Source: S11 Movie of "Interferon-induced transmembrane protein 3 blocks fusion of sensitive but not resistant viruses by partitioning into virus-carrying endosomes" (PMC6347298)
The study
The authors tag IFITM3, an interferon-induced antiviral membrane protein found mainly in late endosomes, with fluorescent proteins and follow single virus particles entering living human lung epithelial A549 cells.

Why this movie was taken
It follows one Lassa pseudovirus (HIV-1 core carrying the Lassa GPc glycoprotein) in an A549 cell stably expressing IFITM3-imTFP1 (blue). The particle carries two markers: mCherry (red), a free content marker that can escape through a fusion pore, and YFP-Vpr (green), which stays with the core and dims at acidic pH. Red and green together look yellow. Viruses were bound in the cold, and entry was started with warm buffer. Widefield stacks of at least three planes were taken every 6-8 s; whether this movie shows a projection or a single plane is not stated. Single panel; clock in h:min:s, about 0 to 54 min. Playback is slowed in places; white arrows were added by the authors. Scale bar 3.1 µm.

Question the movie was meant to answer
Where does the particle go relative to the IFITM3 signal, and do its red and green signals change, when and where?

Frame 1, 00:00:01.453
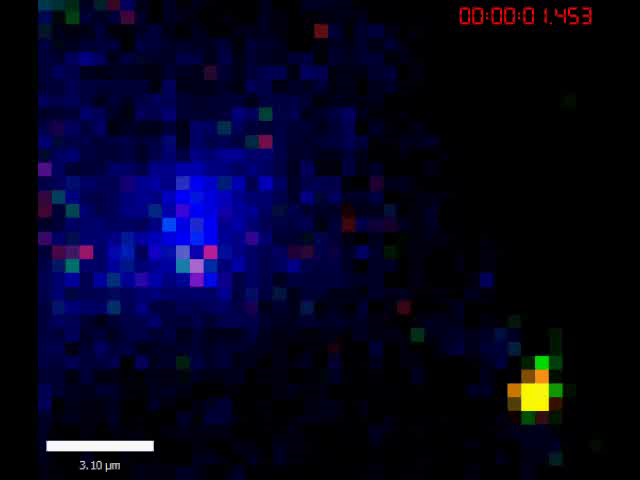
A single Lassa pseudovirus is at the start of entry into an A549 cell that carries the antiviral protein IFITM3. From other work, Lassa GPc binds α-dystroglycan at the surface, the virus is endocytosed, and acid in late endosomes, helped by a switch to the receptor LAMP1, triggers GPc to fuse the viral and endosomal membranes. IFITM3 sits in such endosomes and blocks fusion of viruses such as influenza, while Lassa is reported to resist it. The experiment asks whether this particle reaches IFITM3-bearing membranes and whether it fuses there.

The two markers make this readable. YFP-Vpr should dim if the particle's interior acidifies and recover if a pore reconnects it to the neutral cytosol; mCherry should be lost through a pore large enough to pass it.

At this moment the particle is intact and not detectably acidified, with strong mCherry and YFP-Vpr together. It lies in the sparse IFITM3 signal at what is probably the cell margin, roughly 11 µm from the brightest IFITM3 concentration, likely a cluster of endosomes deeper in the cell. Having been bound in the cold and only just warmed, it is probably still at the surface, though the image cannot prove that. The weak isolated speckles elsewhere are mostly noise.

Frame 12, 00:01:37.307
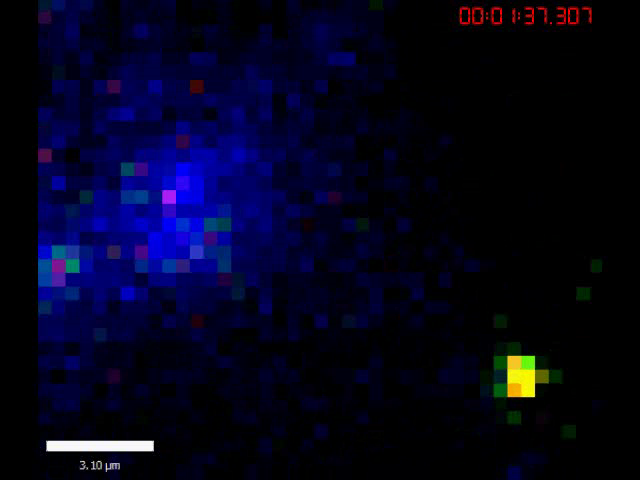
The particle is still in the early, pre-fusion part of entry. Over about 95 s it shifts only about 0.7 µm, slowly and mostly in the second half of the interval. The brightest IFITM3 concentration seems to shift slightly the same way, so the gap between them stays near 11 µm, and part of this motion may be the cell or stage drifting. There is no fast, directed run of the kind motors on microtubules give endosomes, which fits a virus held at the surface by its receptors or in a barely moving early vesicle. The frames cannot separate these.

Both markers remain strong and together. The persistent mCherry gives no sign of a pore large enough to release it, and the undimmed YFP-Vpr gives no sign of an acidified interior, although near-saturated display could hide small losses. No distinct IFITM3 spot gathers at the particle, so it has not visibly reached an IFITM3-rich compartment.

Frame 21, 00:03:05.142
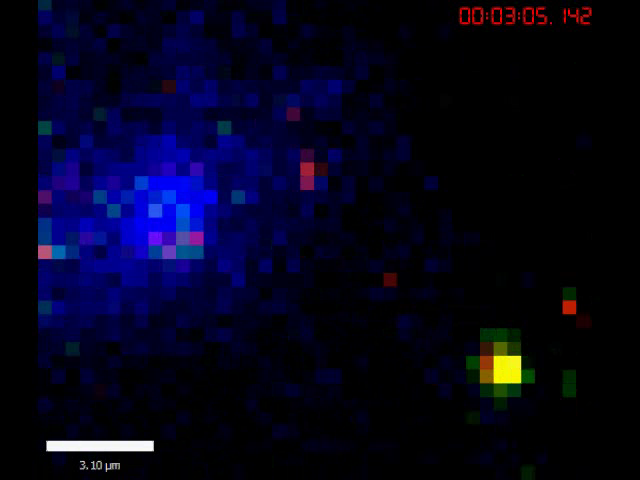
The particle remains in its pre-fusion state, intact and still far from the IFITM3-rich compartments. It creeps about 0.5 µm inward over some 88 s, but the brightest IFITM3 concentration shifts a similar small amount the same way. The roughly 11 µm between them therefore hardly closes, and much of the motion could again be drift of the cell or stage. A virus still tethered to its receptors, or in a newly formed vesicle not yet engaged by motors, would behave this way.

mCherry and YFP-Vpr stay strong and together, so neither content release nor acidification is evident. The slight mCherry offset at the particle's edge changes between time points and probably reflects noise or the delay between channels, not leakage.

The IFITM3 concentration changes from elongated to more compact, probably endosomes jostling or shifting in focus. The weak mCherry- and YFP-channel signal recurring within it is probably autofluorescence or spectral bleed-through, though the movie cannot identify it.

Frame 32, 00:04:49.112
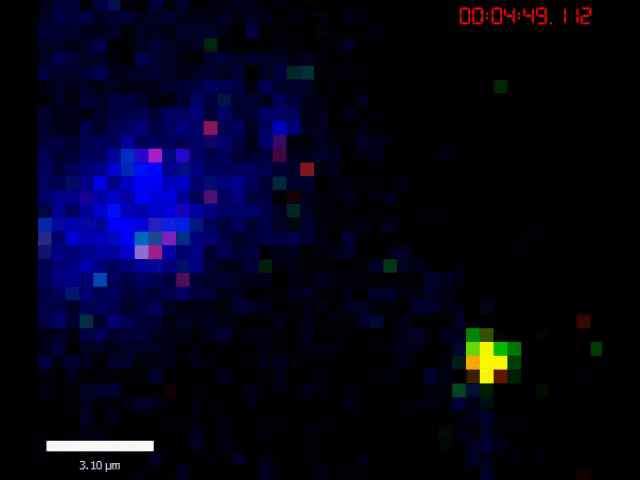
The particle is still waiting at a pre-fusion stage almost 5 min after warming, with no sign that it has entered the IFITM3 compartment. Over about 104 s it creeps roughly 0.5 µm inward in small, irregular steps, while the IFITM3 concentration moves a similar distance the same way. The gap stays near 11 µm, so shared drift again explains most of the motion, and no motor-driven transport shows. Virus held by surface receptors or sitting in a peripheral early vesicle would both fit.

mCherry and YFP-Vpr remain strong and together; their changing edges are no larger than frame-to-frame flicker, so neither acidification nor mCherry release is evident.

The weak mCherry- and YFP-channel signal keeps recurring near one edge of the IFITM3 concentration rather than following its brightest part. That makes simple imTFP1 bleed-through less likely and autofluorescent material in endosomes or lysosomes more likely, though this remains a guess.

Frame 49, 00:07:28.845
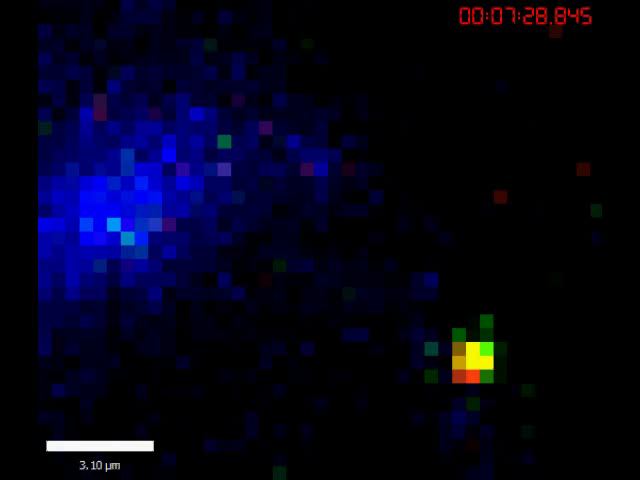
The particle is still stalled before fusion at about 7.5 min. Over 160 s it moves only about 0.4 µm, roughly one image pixel, and nearly holds still for much of that time, so tethering at the surface or in a motor-free peripheral vesicle remains likely. The IFITM3 concentration spreads and shifts deeper into the cell, probably as endosomes rearrange, and the gap stays near 11 µm.

YFP-Vpr shows no sustained dimming and mCherry no sustained loss; the mCherry-rich edge comes and goes between time points. An intact viral membrane can hold protons out, so a bright YFP-Vpr does not by itself prove neutral surroundings. In other work, however, Lassa pseudoviruses become leaky to protons on average about a minute after their endosome turns acidic, probably still in early endosomes (PMC10406333). The lasting YFP-Vpr signal therefore tilts toward a particle still outside or barely internalised, although display saturation could hide partial dimming.

The weak mCherry- and YFP-channel signal now appears at both ends and within the brightest part of the IFITM3 concentration. My earlier argument against bleed-through, based on its staying near one edge, is therefore weakened; noise, bleed-through and autofluorescence all remain possible.

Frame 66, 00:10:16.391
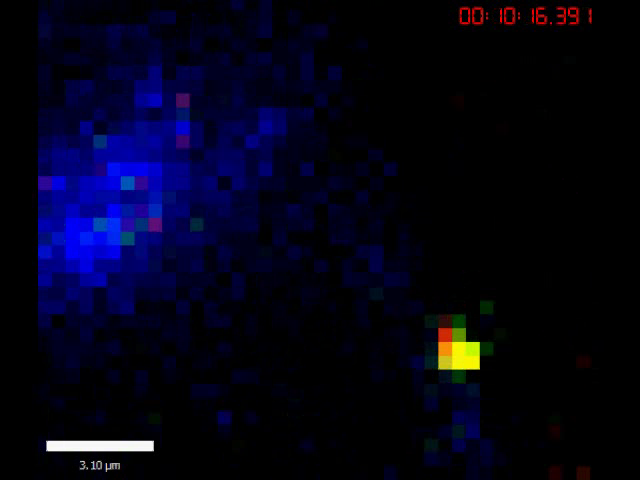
The particle is still held before fusion at just over 10 min, close to the cell margin. Over about 168 s it wanders roughly 0.4 µm, mostly inward, in small irregular steps. It still lies about 11 µm from the main IFITM3 concentration, so receptor tethering or a barely moving peripheral vesicle remains likely.

A faint strip of IFITM3 signal recurs just beside the particle, where the cell's dim signal gives way to dark background. This is probably plasma membrane or a thin edge of the cell: IFITM3 is known to pass through the surface before being endocytosed. It is too weak and diffuse to suggest an IFITM3-rich endosome.

YFP-Vpr and mCherry both persist, and the mCherry-rich edge switches sides between time points, so neither acidification nor content release is evident.

In the IFITM3 cluster, weak mCherry- and YFP-channel signal recurs mainly on the side facing the particle, tilting modestly back toward autofluorescent endosomal material over simple bleed-through.

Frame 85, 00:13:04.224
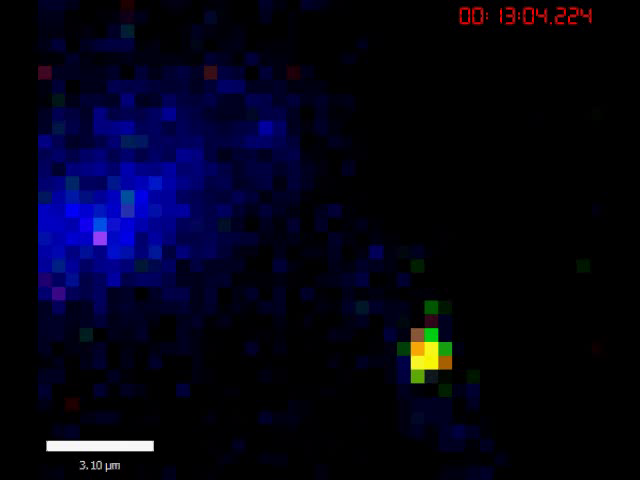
The particle is still intact and probably peripheral at 13 min, but it creeps further inward than before, about 0.8 µm in 168 s. The gap to the main IFITM3 concentration narrows from roughly 11 to 10 µm, though that diffuse cluster's changing shape makes the figure uncertain. The cell edge beside the particle shifts by only about 0.2 µm over the same time. Shared drift or retraction, which explained most of the earlier creep, therefore explains little of this one, and the virus is beginning to move relative to the margin. Slow cortical or actin-driven flow could carry a surface-bound virus this way, as could slow movement of a new vesicle. Motors on microtubules typically move endosomes much faster.

YFP-Vpr and mCherry stay together, with only flickering edges, so neither acidification nor a content-releasing pore is evident. No IFITM3 spot forms around the particle.

In the IFITM3 cluster, weak mCherry- and YFP-channel signal keeps returning to one small region, often away from the brightest IFITM3. That weakens noise and bleed-through as explanations and favours an autofluorescent endosome or lysosome, though a dim second particle cannot be excluded.

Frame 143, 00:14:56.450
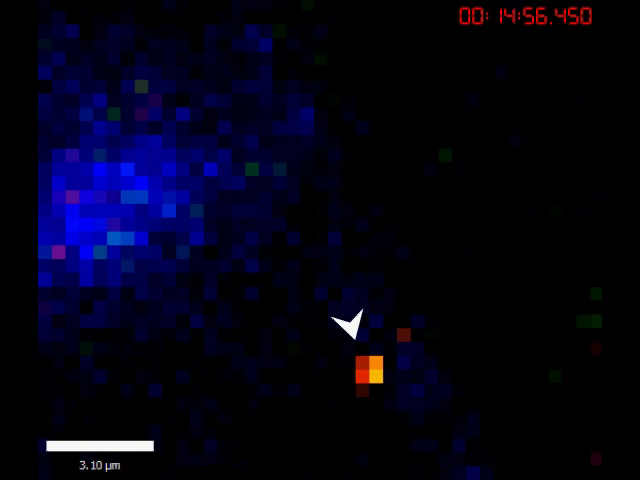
The virus has probably just been drawn inward in a vesicle and its interior acidifies within seconds. Until about 14:00 it holds near the edge with both markers strong. By 14:08 it has moved about 1.2 µm with YFP-Vpr still bright. By 14:16 it lies almost 2 µm from its starting place and YFP-Vpr has dropped to less than half, reaching about a quarter or less from 14:24 on, while mCherry remains. The dimming then persists, where the authors place their arrow. The thin IFITM3 strip stays behind, so the virus moved relative to the cell edge, and movement came first.

Such a step fits a motor-carried vesicle. For Lassa, other work shows that the interior acidifies because GPc, refolding in a newly acidic endosome, makes the viral membrane leaky to protons, well before a fusion pore opens (PMC10406333). The sharp drop therefore probably marks acid reaching GPc and GPc starting to act, not just a pump switching on around an inert particle.

Selective YFP-Vpr loss argues against defocus alone, and its abruptness against gradual bleaching. mCherry shows no lasting loss and YFP-Vpr no recovery, so nothing indicates a fusion pore.

No distinct IFITM3 spot surrounds the particle, still about 9 µm from the main concentration, so it acidified without visible IFITM3 enrichment. The long wait now looks more like a surface-bound or near-neutral stage; the frames cannot fix the moment of uptake.

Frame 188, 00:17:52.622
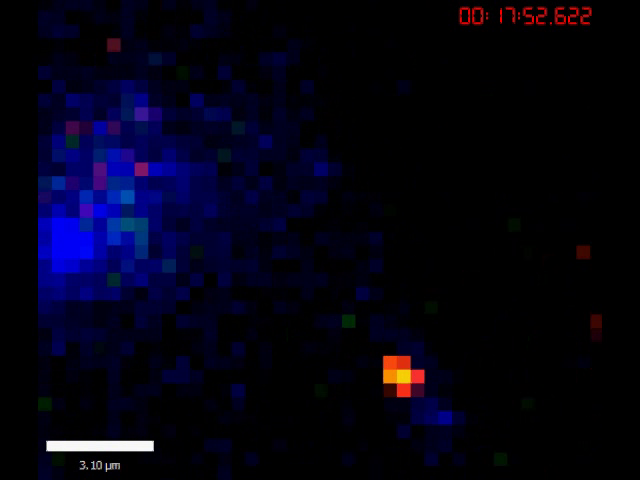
The particle stays in an acidified, pre-fusion state, but its carrier moves back toward the cell margin instead of continuing inward. Between 14:56 and 16:48 it drifts outward by about 1.4 µm, mostly after 15:52, then returns about 0.5 µm inward by 17:52, ending beside the faint IFITM3 strip. The cell edge itself hardly moves, so the carrier is moving within the cell. Small endosomes are known to shuttle back and forth when dynein and kinesin pull in turn, but these average speeds are also slow enough for loose tethering or actin-based motion. The earlier inward jump therefore now looks like a local excursion, not the start of a sustained run.

YFP-Vpr stays at about a quarter of its initial level. Its centre looks brighter at some moments from 15:52, but the signal summed over the whole particle does not rise, so light concentrated in one pixel explains this and there is no sign of re-neutralisation. mCherry persists, giving no sign of a pore large enough to release it.

No bright IFITM3 spot forms around the particle. The main IFITM3 concentration is again about 10 µm away, so the virus has not reached it.

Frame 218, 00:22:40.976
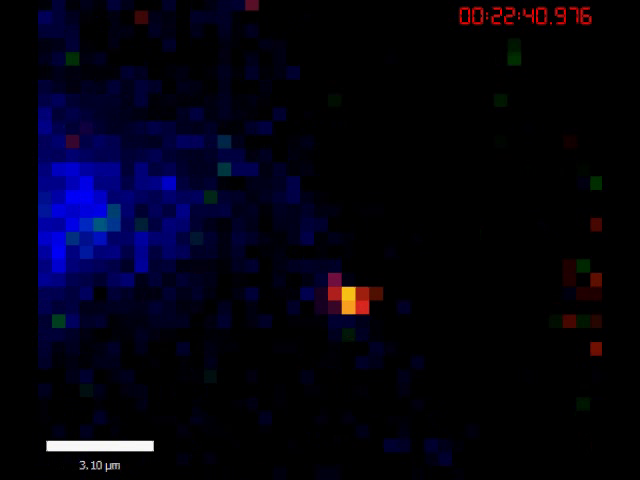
The virus remains in an acidified, pre-fusion state while its carrier shuttles in larger steps near the cell margin. It lingers until 18:40, slips about 1.5 µm outward by 19:28, and returns about 2 µm inward by 20:16. After a pause and a reversal of about 1 µm, it advances about 3 µm between 21:53 and 22:40. The cell edge also draws in by roughly 1 µm or more over the interval, but the reversals and the last run are faster than that. These steps roughly follow the faint IFITM3 edge. Such back-and-forth along a similar path suggests a vesicle on a microtubule with dynein and kinesin alternating, making loose tethering less likely than I suggested before, though no track is visible.

YFP-Vpr stays near a quarter of its starting level: bright centres come and go, but the whole-particle signal does not rise, so re-neutralisation is not shown. mCherry dips briefly at 21:53 but returns, so this was not pore release.

The main IFITM3 concentration is now about 8 µm away, and no distinct IFITM3 spot travels with the particle.

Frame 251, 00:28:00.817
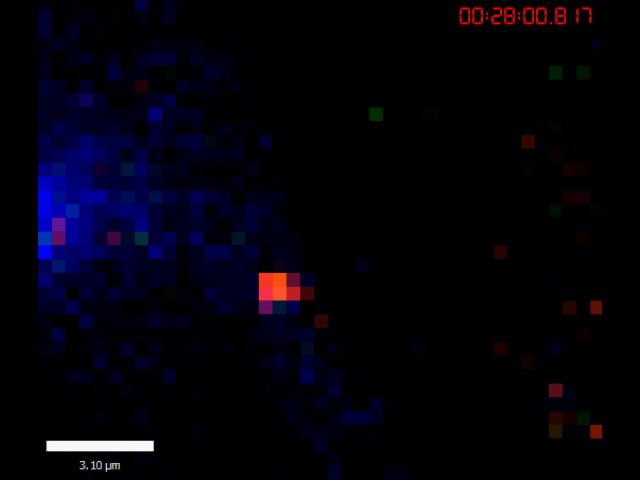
The virus stays acidified and pre-fusion while its carrier moves about 2 µm further inward, in uneven steps. It covers most of that by 24:24, then runs back about 2.8 µm toward the margin by 24:57, returns inward by 26:16, and then only jiggles. So large a reversal within about half a minute again fits a vesicle pulled by opposing motors. The faint IFITM3 cell edge also draws inward by roughly 1.5 µm, so margin retraction or drift could account for much of the net advance, though not for the reversal. The main IFITM3 concentration is about 7 µm away, an uncertain figure because that cluster now runs out of view.

YFP-Vpr brightens slightly at 25:29 but is low again from 26:16, so no lasting re-neutralisation has occurred. Persistent mCherry gives no sign of a pore large enough to pass it; the elongated outline at 24:24 is brief and probably reflects movement during acquisition.

Weak IFITM3 signal now overlaps the particle repeatedly. Averaged over the interval it is about 1.7 times that at nearby positions along the particle's own path, and it follows the particle. Just after acidification, with mCherry similarly bright, there was no such excess, so bleed-through is unlikely. Diffuse cell signal that merely lies over the virus should not follow it, so its vesicle has probably gained a little IFITM3, still far below the main concentration.

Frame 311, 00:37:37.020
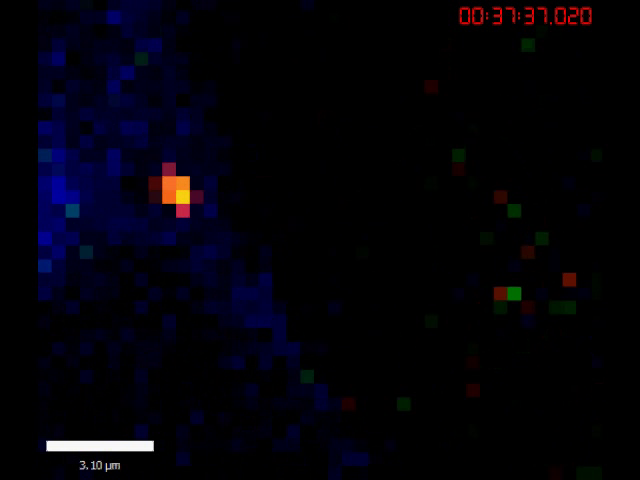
The virus is carried about 4 µm further into the cell, still with its contents inside. It covers most of this by 31:13, pauses, slips about 1.5 µm outward by 34:24, returns about 2 µm inward by 36:00 and then barely moves. These reversals again fit a vesicle pulled by opposing motors. The cell edge nearest the particle draws inward by only about 1 µm and the virus now sits about 1.5 µm inside the margin, so retraction or drift explains less of this advance than of the last one.

YFP-Vpr rises a little at 29:37 and 34:24 but falls after each. It is slightly brighter again at the end, which could be early re-neutralisation through a small pore, but one time point within this flicker does not show it. Persistent mCherry gives no sign of a pore that passes it.

The visible part of the IFITM3 concentration is dimmer and more diffuse, now roughly 3.5 µm away. A faint IFITM3 excess keeps company with the particle: it is hard to see at single moments, but on average the signal on the virus is about 1.3 to 1.7 times that nearby until 35 min, and weaker for a time after 36 min. This supports a little IFITM3 in the vesicle, without the bright, self-evident spot expected of an IFITM3-rich endosome.

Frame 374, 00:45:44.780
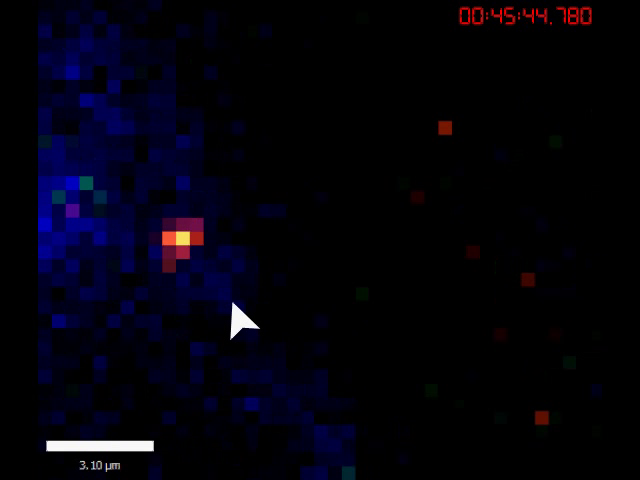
The virus still holds its contents at almost 46 min, and its carrier shuttles along the cell margin instead of moving deeper. After a pause it dashes about 2.3 µm along the edge between 40:24 and 40:40. It then reverses, travelling about 4.5 to 5 µm back past its starting place to lie close to the margin by 42:32, and afterwards makes shorter steps along the edge and inward. Runs of this speed followed by reversal are strong evidence for a vesicle pulled by opposing motors, since the cell edge stays almost still. It ends roughly 3.5 µm from the visible IFITM3 concentration, no closer than before.

The YFP-Vpr rise at 37:37 did not last, so it was probably not re-neutralisation. The authors' second arrow appears from 45:12, but the whole-particle signals of YFP-Vpr and mCherry are both still within their earlier range at 45:44. The brighter YFP-Vpr pixel there is flicker as far as these frames show, so fusion has not visibly begun.

A faint IFITM3 excess, about 1.5 times the nearby cell signal on average, still moves with the particle along this path. That makes a little IFITM3 in its vesicle probable, though no bright spot forms.

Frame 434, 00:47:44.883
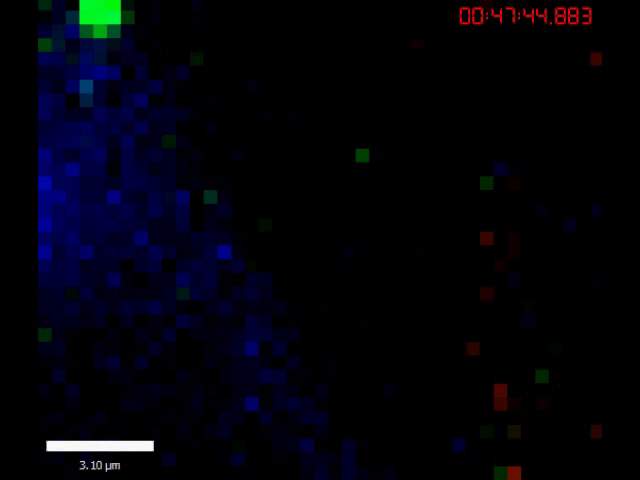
The virus fuses: its contents escape and its core is now connected to the cytosol. At 45:52 YFP-Vpr is still dim. At 46:00 it is as bright as before acidification while mCherry remains, and by 46:08 mCherry is gone. The interior is therefore re-neutralised through a fusion pore that passes protons first and mCherry within about 8 to 16 s. Other work on Lassa pseudoviruses saw both simultaneous release and delays of seconds to minutes while small pores widened (PMC9410554). Here the order rests on one time point, and a delay between channels could contribute. YFP-Vpr then stays bright, unlike earlier flickers. Bleaching or lysosomal breakdown could remove mCherry but would not restore YFP-Vpr; return to the surface could restore it but would not empty the virus.

Fusion occurs about 3 µm from the main IFITM3 concentration, with only the faint excess described before on the virus. This fits fusion outside a strongly IFITM3-bearing endosome, but not in a membrane free of IFITM3.

The core stays within about 1 µm of the fusion site until 46:32, then travels roughly 7 µm along the cell margin by 47:44 in bursts of up to 1.7 µm in 8 s separated by pauses, without clear reversals. Motors probably carry it. The IFITM3 excess is no longer detected once it moves off, so it may have left the endosome, but that rests on few time points.

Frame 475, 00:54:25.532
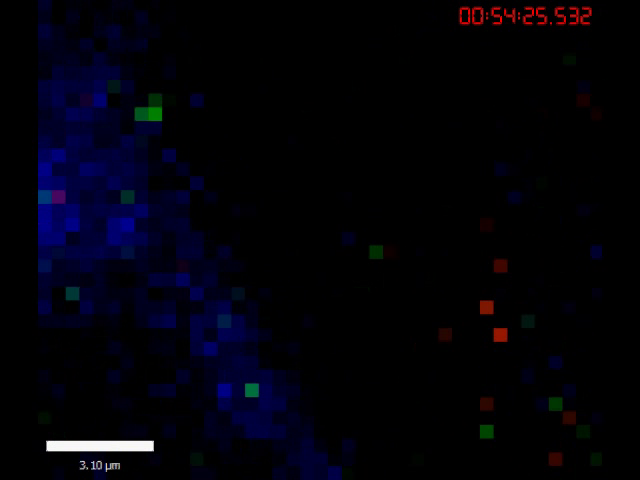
The viral core, now emptied of mCherry, keeps moving after fusion, and its YFP-Vpr signal fades. The core leaves the field between 47:44 and 48:00. A YFP-Vpr spot without mCherry re-enters at the same border by 51:13, probably the same core, although the gap in view leaves its identity unproven. The spot travels back about 2 µm by 52:09 and nearly 3 µm more by 53:13, then reverses about 2 µm toward the cell edge. The one-way motion in my last note was therefore only a stretch of two-way transport, fitting a core pulled by opposing motors, free or still attached to endosomal membrane.

YFP-Vpr has already fallen to about half its post-fusion level by 52:09, then to about a quarter by 53 min, and is barely visible at the end. Vpr shedding is the likeliest cause: in other work, tagged Vpr left post-fusion cores with a half-time of about 11 min in A549-derived cells, independently of capsid stability (PMC4625717). The fading therefore need not mean that the core has opened. Bleaching seems unlikely, because YFP-Vpr held steady for half an hour before fusion; defocus remains possible. Re-acidification is less likely once a pore has released mCherry, which does not return.

The core crosses diffuse IFITM3 without gathering a distinct spot, so IFITM3 has not visibly followed it.

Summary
Lassa pseudovirus enters by endocytosis, and acid, aided by LAMP1 in other work, triggers GPc to fuse the viral and endosomal membranes. IFITM3 blocks this step for some viruses. Here one particle stayed near the cell margin for about 14 min, with mCherry and YFP-Vpr strong and little movement beyond drift shared with the cell edge, until a slow creep after 10 min. By 14:08 it had stepped inward, and by 14:16 YFP-Vpr had dimmed while mCherry remained. The virus was therefore probably in an acid vesicle with its membrane made leaky to protons by GPc, as other work describes (PMC10406333). For the next 31-32 min its carrier shuttled back and forth, probably pulled by opposing motors, with net inward progress partly due to retraction or drift of the cell edge. YFP-Vpr flickered around a low, flat level. By 46:00 YFP-Vpr had brightened with mCherry still present, and by 46:08 mCherry was gone: a pore had opened and widened. The core then moved away in rapid bursts, left the field by 48:00, and probably re-entered by 51:13, moving both ways and fading.

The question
The movie answers the marker question clearly and the IFITM3 question partly. YFP-Vpr dims between 14:08 and 14:24 near the cell edge, then recovers between 45:52 and 46:00. mCherry is lost between 46:00 and 46:08 and does not return (54:25). This order supports fusion from an acidified compartment. At acidification the particle shows no IFITM3 excess. From about 22 min until fusion it carries a faint one, on average about 1.3 to 1.7 times the nearby cell signal and hard to see in single frames, so its vesicle probably holds a little IFITM3. It never reaches the main concentration, about 3 µm away at fusion. In a companion movie (S12) another Lassa particle fuses from an obviously IFITM3-positive endosome, with about three times the surrounding signal. The present particle thus fits fusion outside strongly IFITM3-positive endosomes, but not proof of an IFITM3-free membrane, and avoidance is not the rule for every Lassa particle. Focus and coarse resolution limit the estimate.

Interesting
1. Fusion lags interior acidification by almost 32 min. In chicken DF-1 cells the average lag was about 8 min with human LAMP1 and 18 min without it (PMC9410554), so this is a slow particle. Because Lassa virions probably turn leaky in early endosomes, the vesicle may first have to mature and acquire LAMP1; the slow gain of faint IFITM3 would fit that. The lag is fairly certain for this particle; its cause is a guess. Many particles could be followed with Rab5, Rab7 and LAMP1 markers, in LAMP1-knockout cells, or with acidification blocked at set times after YFP-Vpr dims.

2. YFP-Vpr recovers before mCherry leaves, suggesting a small pore that widens within about 8 to 16 s. I am moderately sure, because the order rests on one time point and channel delay could contribute. Faster imaging with content markers of different sizes would measure widening, and IFITM3 levels could be varied to see whether it changes.

3. The emptied core lingers about half a minute, travels about 7 µm by 47:44, then probably returns. It may be motor-driven while free, or still attached to the endosome; the faint IFITM3 is not detected on it after it moves off, which hints at release but rests on few time points. A wider field, an endosomal membrane label, nocodazole and dynein inhibition would help. Its YFP-Vpr fading probably reflects Vpr shedding, which other work found independent of capsid stability (PMC4625717), so a separate capsid marker would be needed to tell when the core opens.

